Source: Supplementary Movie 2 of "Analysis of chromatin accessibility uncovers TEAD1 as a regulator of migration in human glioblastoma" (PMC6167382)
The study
The authors map open chromatin in stem-like cells sorted from human glioblastoma and fetal germinal matrix, pick out candidate transcription factors, and test two of them, TEAD1 and TEAD4, by CRISPR-Cas9 knockout in patient-derived glioblastoma lines.

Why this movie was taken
It is the TEAD1-knockout part of a spheroid dispersion assay; a separate movie shows the sham-CRISPR control. Cells were grown as floating spheres for a week, then placed on a poly-D-lysine substrate (with or without laminin; which was used here is not stated, though the associated figure panel used poly-D-lysine alone) in serum-free medium without EGF or bFGF. The line is probably G-13063. Single field of live cells, greyscale transmitted light, apparently with no fluorescent marker. Imaged on an In Cell Analyzer 2200, about 30 images at 1-hour intervals, 0 to 30 h (stated for the control movie, "similar parameters" here). No clock or scale bar is printed.

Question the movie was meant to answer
How do TEAD1-knockout cells in and around the spheroids behave over time after being placed on the substrate?

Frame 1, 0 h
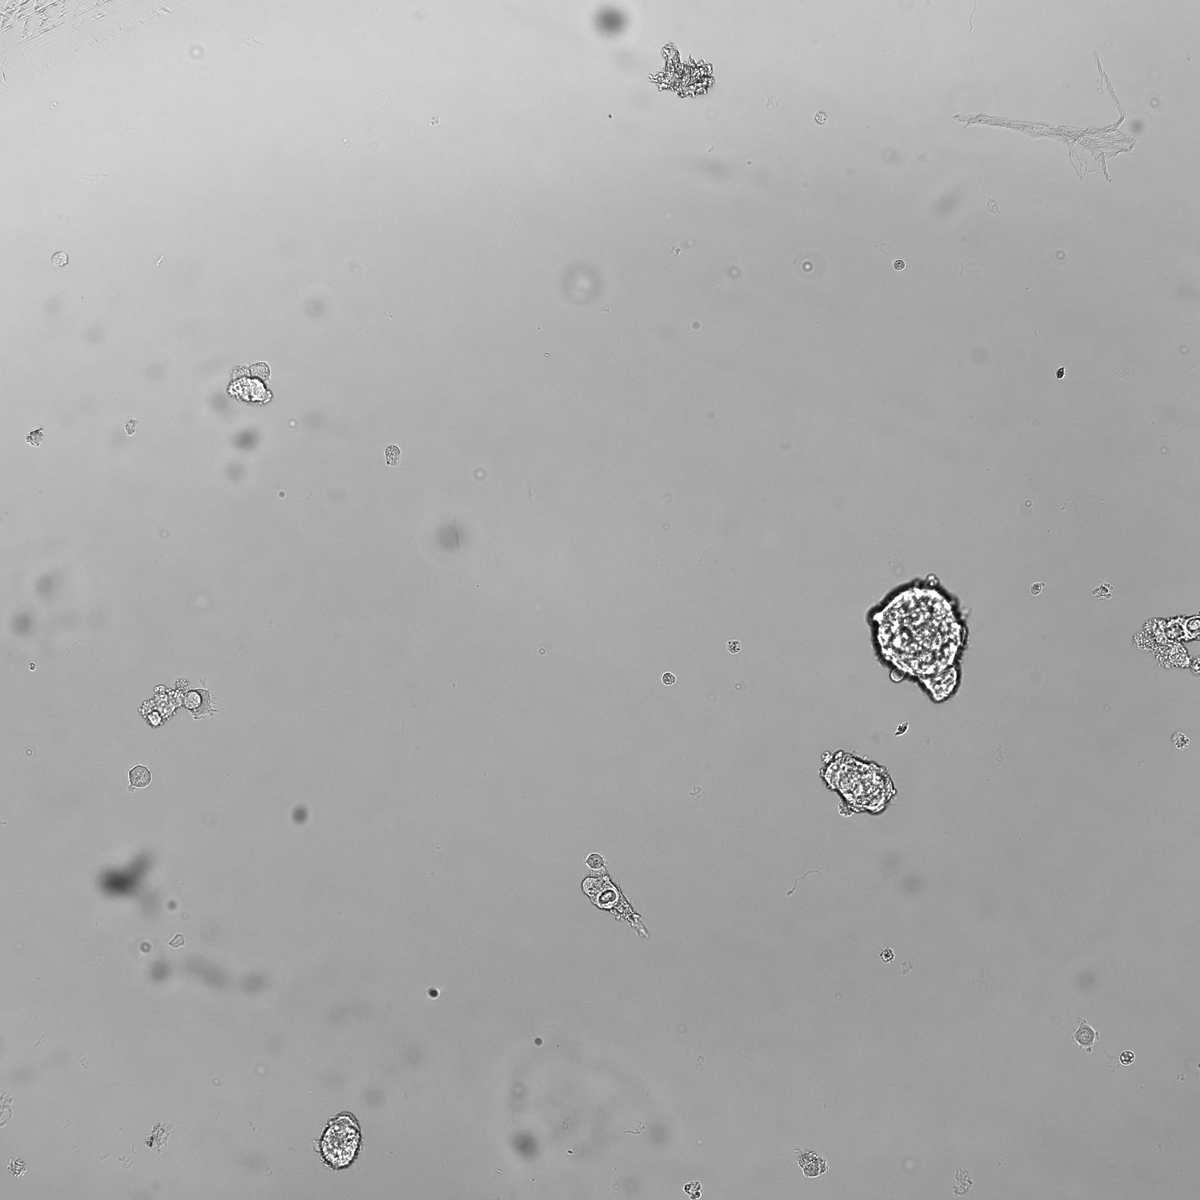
These are patient-derived glioblastoma cells lacking TEAD1, filmed just after their floating spheres were placed on a surface. In a sphere, cell-cell adhesion and cortical tension hold the cells in a compact ball. To disperse, edge cells must grip the substrate, push out actin-driven protrusions, pull against their neighbours and crawl away. Poly-D-lysine holds cells mainly by charge; without laminin, they would have to rely on matrix they secrete for integrin ligands, and without EGF and bFGF they lose two signals that promote growth and motility. TEAD1 is the DNA-binding partner of YAP/TAZ, which in other cells drives genes for adhesion, cytoskeleton and migration, so the experiment asks whether dispersal still works without it.

At this point the large spheroids are still cohesive: the biggest is a dense, sharply bounded ball with a small lobe of cells, and neither it nor its neighbour has a halo of emigrating cells. Some smaller groups have probably begun to attach, since thin, flatter cells lie against the small clump in the close-up and another cluster tapers into a process. Most scattered single cells are rounded or granular, with few long protrusions; one frame cannot tell freshly settled cells from dying ones. Any knockout effect must be judged against the sham control.

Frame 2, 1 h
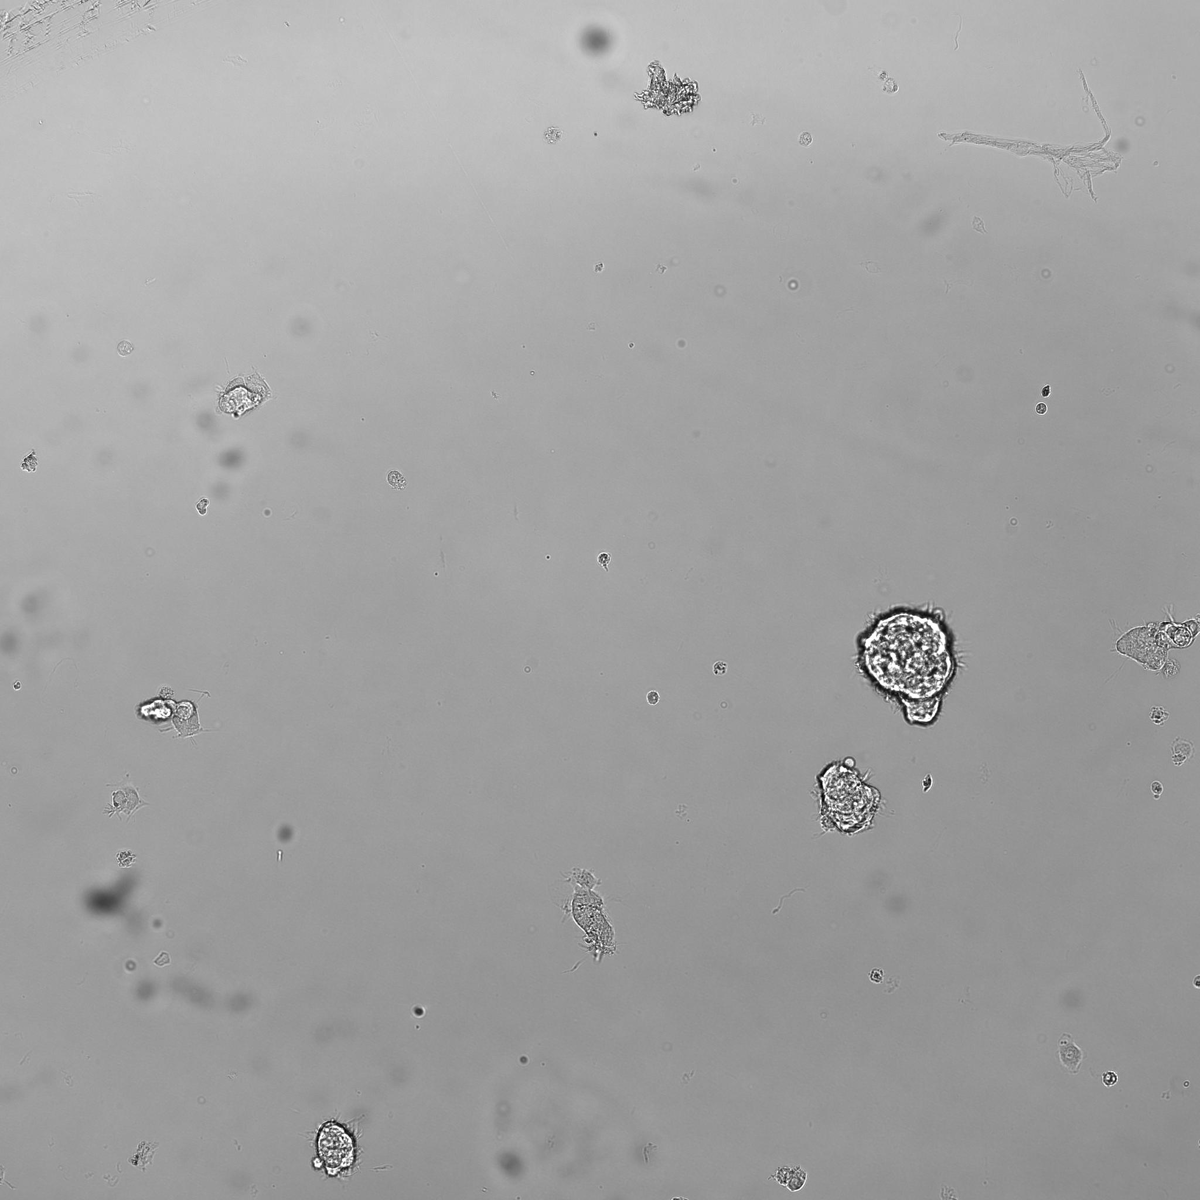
The knockout cells are gripping the substrate and starting to protrude. Fine spikes now fringe the largest spheroid and its two compact neighbours, where edges were mostly smooth or knobbly an hour ago. These are probably filopodia, bundled actin pushed out by edge cells to probe and anchor, though some could be retraction fibres. The spheroid bodies stay compact and no cell has left, so cell-cell cohesion still outweighs outward pull.

Small groups go further, probably because more of their cells touch the surface. The granular cluster level with the big spheroid has flattened into a broad sheet with fine fibres, the tapering cluster has become a flat patch, and one formerly rounded cell is now star-shaped. Such spreading can use actin and adhesion proteins already made, so TEAD1 is evidently not essential for these first steps; a slower or weaker response needs the control. Several loose round cells changed place or vanished, probably unattached and drifting rather than crawling.

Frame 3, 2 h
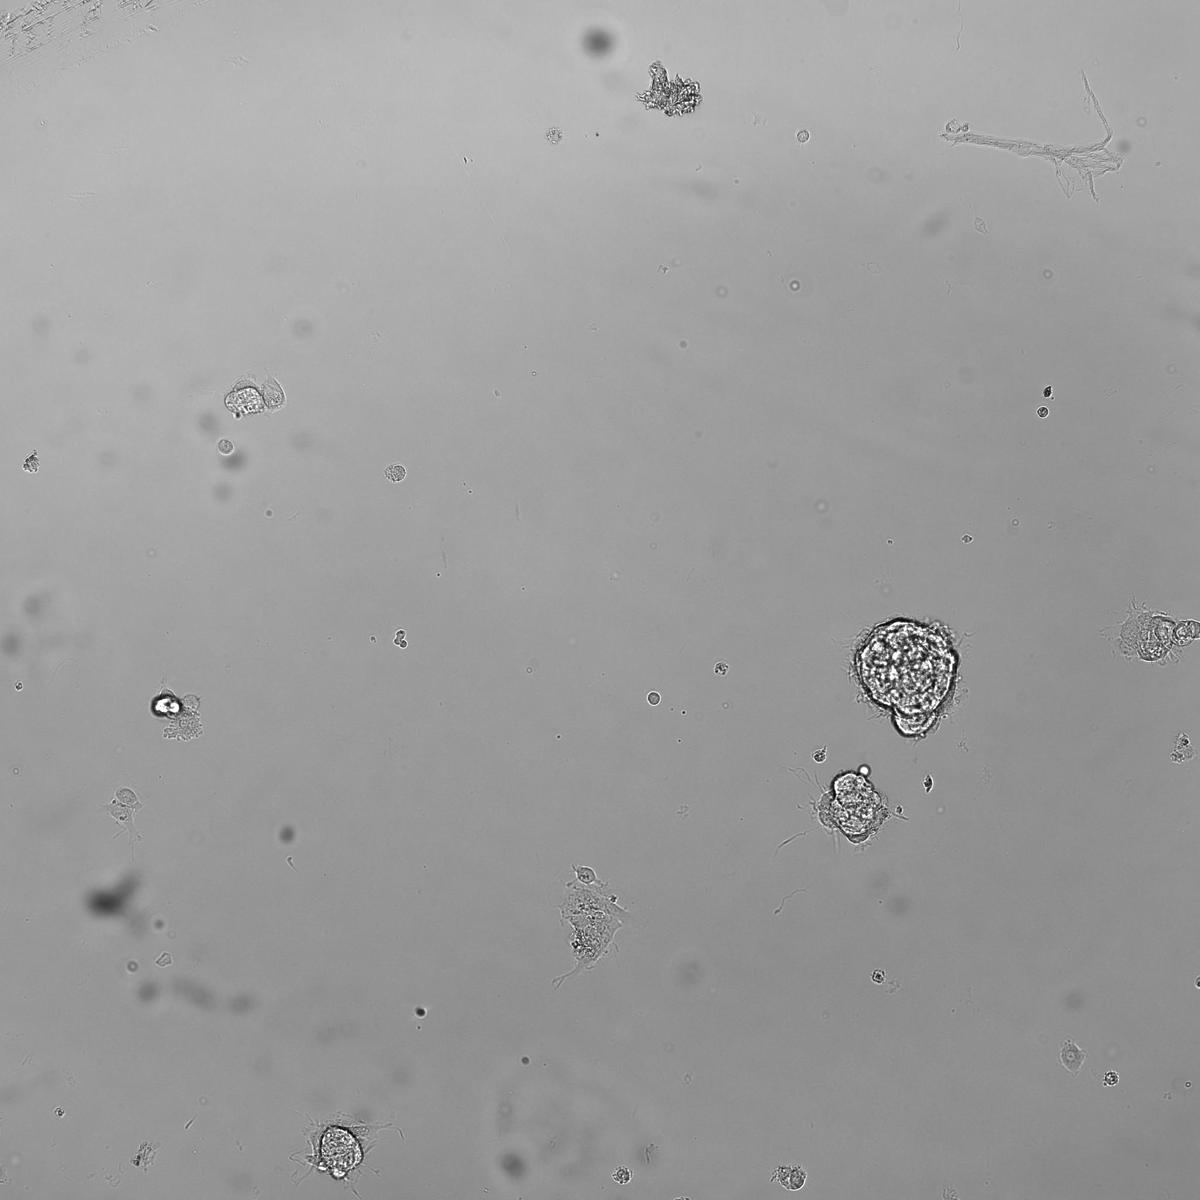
The knockout spheroids are moving from probing to spreading: their edge cells now push thin cytoplasm out over the substrate. The two smaller spheroids show this best. Each has gained a low, flat skirt around a still-dense core, with processes well beyond the earlier spikes, and thin strands lie further out beside the middle spheroid. Spikes followed by a skirt favour outward protrusion over retraction fibres, probably Arp2/3-driven sheets filling in between anchored filopodia. The largest spheroid has only a faint fringe and keeps its shape, perhaps because few of its many cells touch the substrate.

The already flat groups are remodelling. The tapering cluster has broadened and drawn out a tail, and in the close-up a flat cell beside the clump now has its own curved edge but stays in contact, so its junctions probably still hold. No cell has clearly left a spheroid. Attachment and early spreading therefore proceed without TEAD1; detachment and sustained migration remain untested.

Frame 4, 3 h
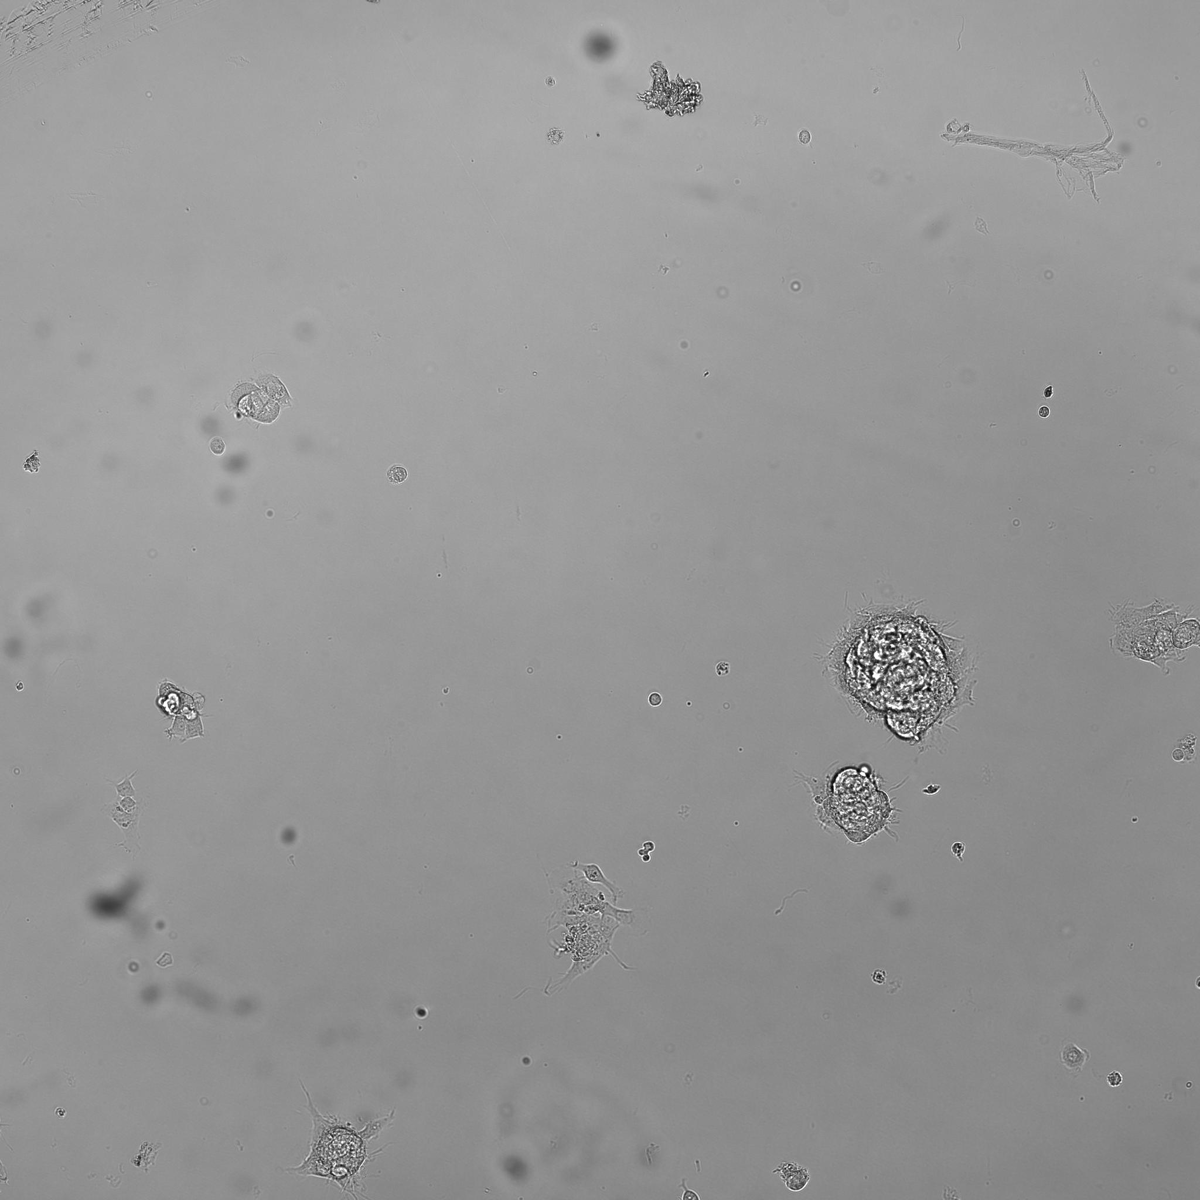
The largest knockout spheroid has now started to spread: in one hour its faint fringe became a broad, thin skirt with radial spikes around nearly the whole edge, and its core lost its sharp outline. Its covered area is now roughly one and a half times that at 0 h. Its lag at 2 h was therefore a delay, not an inability, probably because a big ball takes longer to build enough contact area. When grip on the substrate begins to outweigh cell-cell cohesion and cortical tension, an aggregate flattens much as a droplet wets a surface.

The smallest spheroid is further along, its fine fibres replaced by broad-based, tapering arms that probably include whole cells pulling outward. The middle one has changed least, and its longer strands have partly gone, so some early protrusions did not hold. In the close-up, the clump has relaxed into individually outlined flat cells still touching one another. Cells at the tapering cluster's margin are elongating, but none has clearly broken free. Several single cells remain round, showing that attachment is uneven.

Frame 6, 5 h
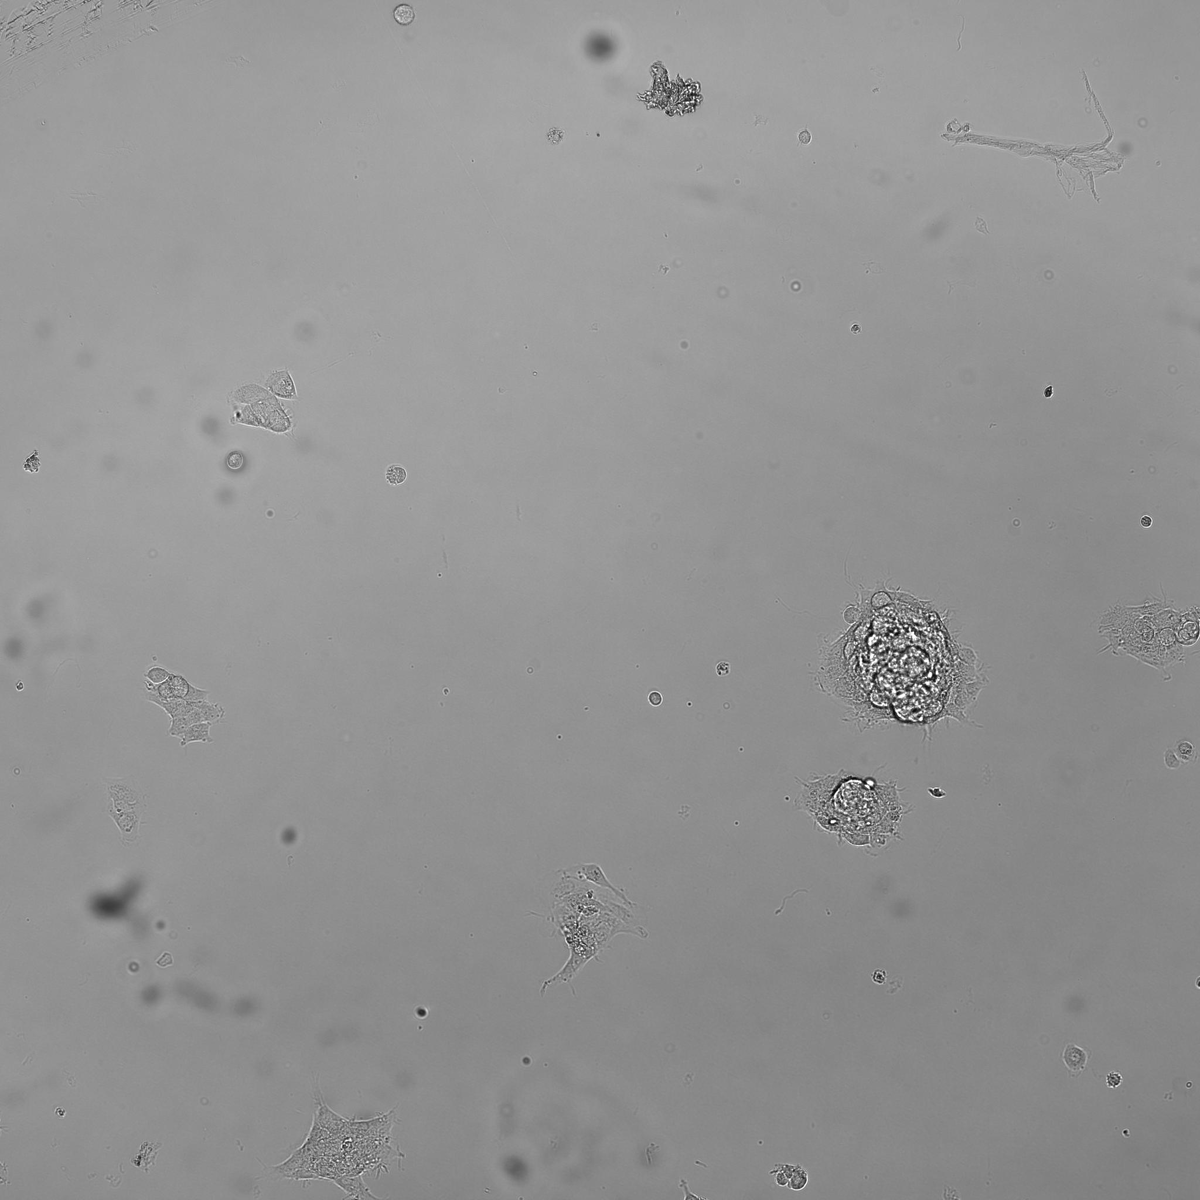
The knockout aggregates are flattening as cohesive sheets, and the smallest spheroid has completed the change: its dense core faded at 4 h and is gone at 5 h, leaving one thin, many-cornered sheet. The space between its arms filled in, so they acted as anchors for collective spreading rather than as cells departing. The middle spheroid has caught up, its core shrinking as a broad skirt of individually outlined cells grew around it, probably as cells from the ball moved down onto the substrate. The largest still has a big core inside a wider skirt; its lower lobe no longer juts out, and rounded cells now sit at the opposite edge.

Cell-cell contacts are loosening only locally. In the close-up, a flat cell stays joined to its group by a narrow contact, while a lone cell became oval and spiky at 4 h, then round and granular again, so its grip probably failed. No cell has clearly escaped a spheroid.

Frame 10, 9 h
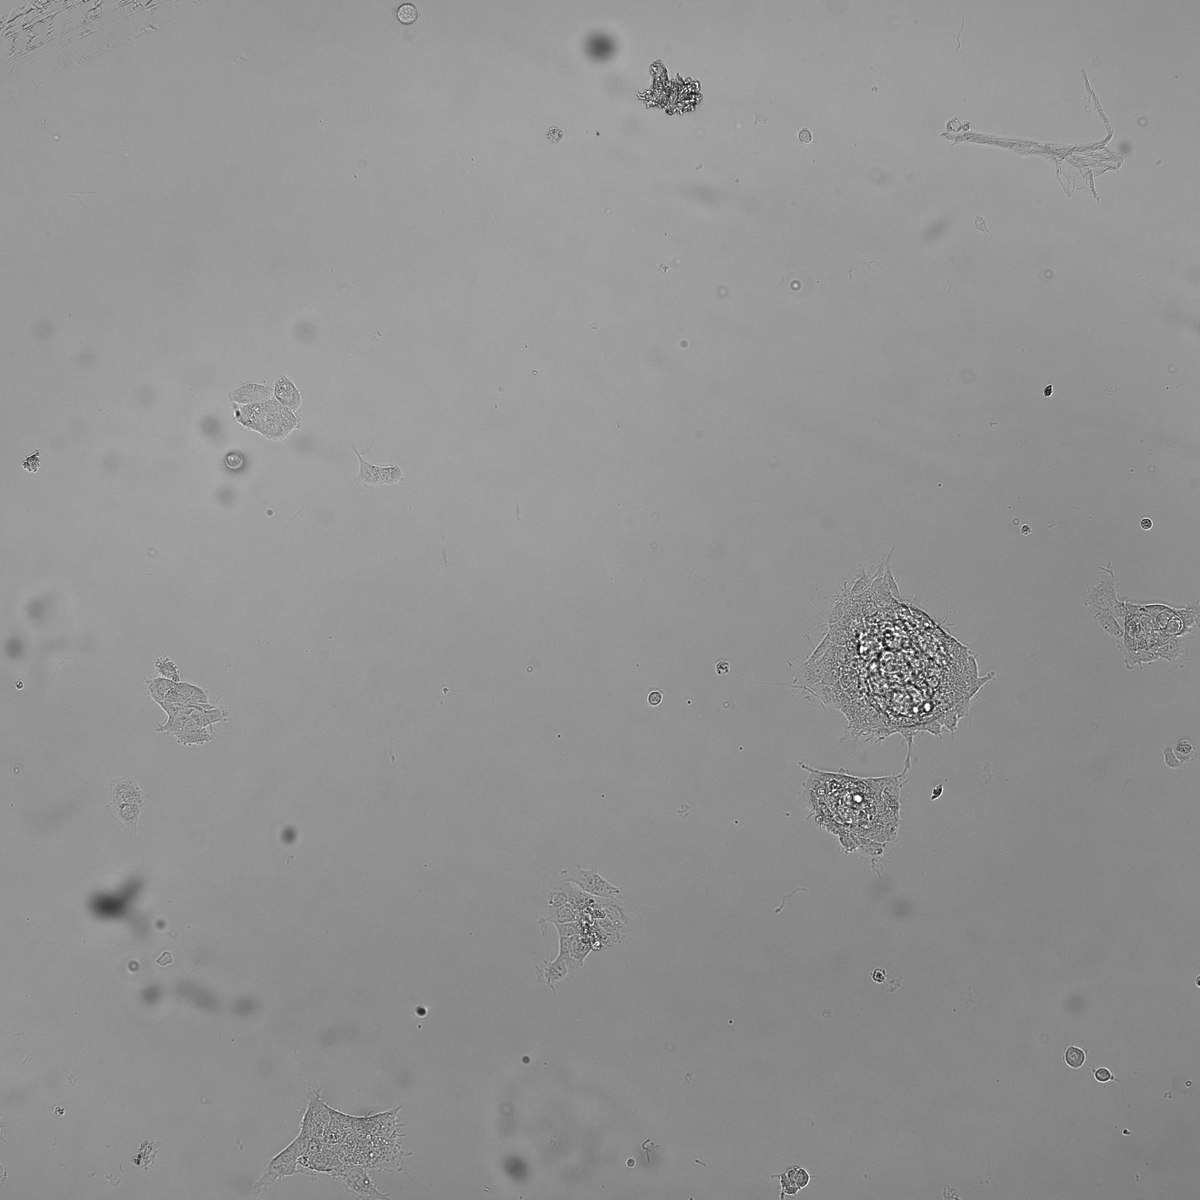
The knockout aggregates are now pulling as well as pushing. The largest spheroid has gained area, covering a little over twice its starting footprint, while its core lost its dark rim and flattened, probably as inner cells settled into the sheet; round cells bulged at its lower edge at 6-7 h and were mostly gone by 9 h. Its margin has become angular, and the middle spheroid has a smooth concave edge between corners, the shape expected when actomyosin tension is pinned at a few strong adhesions. By 9 h a thin process joins the two, though which one sent it is unclear and no whole cell has crossed.

In the tapering cluster, the tail's long thin tip drew back, but by 8-9 h a cell body had moved out along it, still joined to the group by a neck. Here a process came first and the cell followed. In the close-up, one cell presses against its group at 8 h, then loosens again without leaving. The lone cell re-spread from 6 h, elongated and grew a long process, yet hardly travelled, so its rounding at 5 h was only a pause. Motile shape changes persist without TEAD1, but dispersal is still not evident.

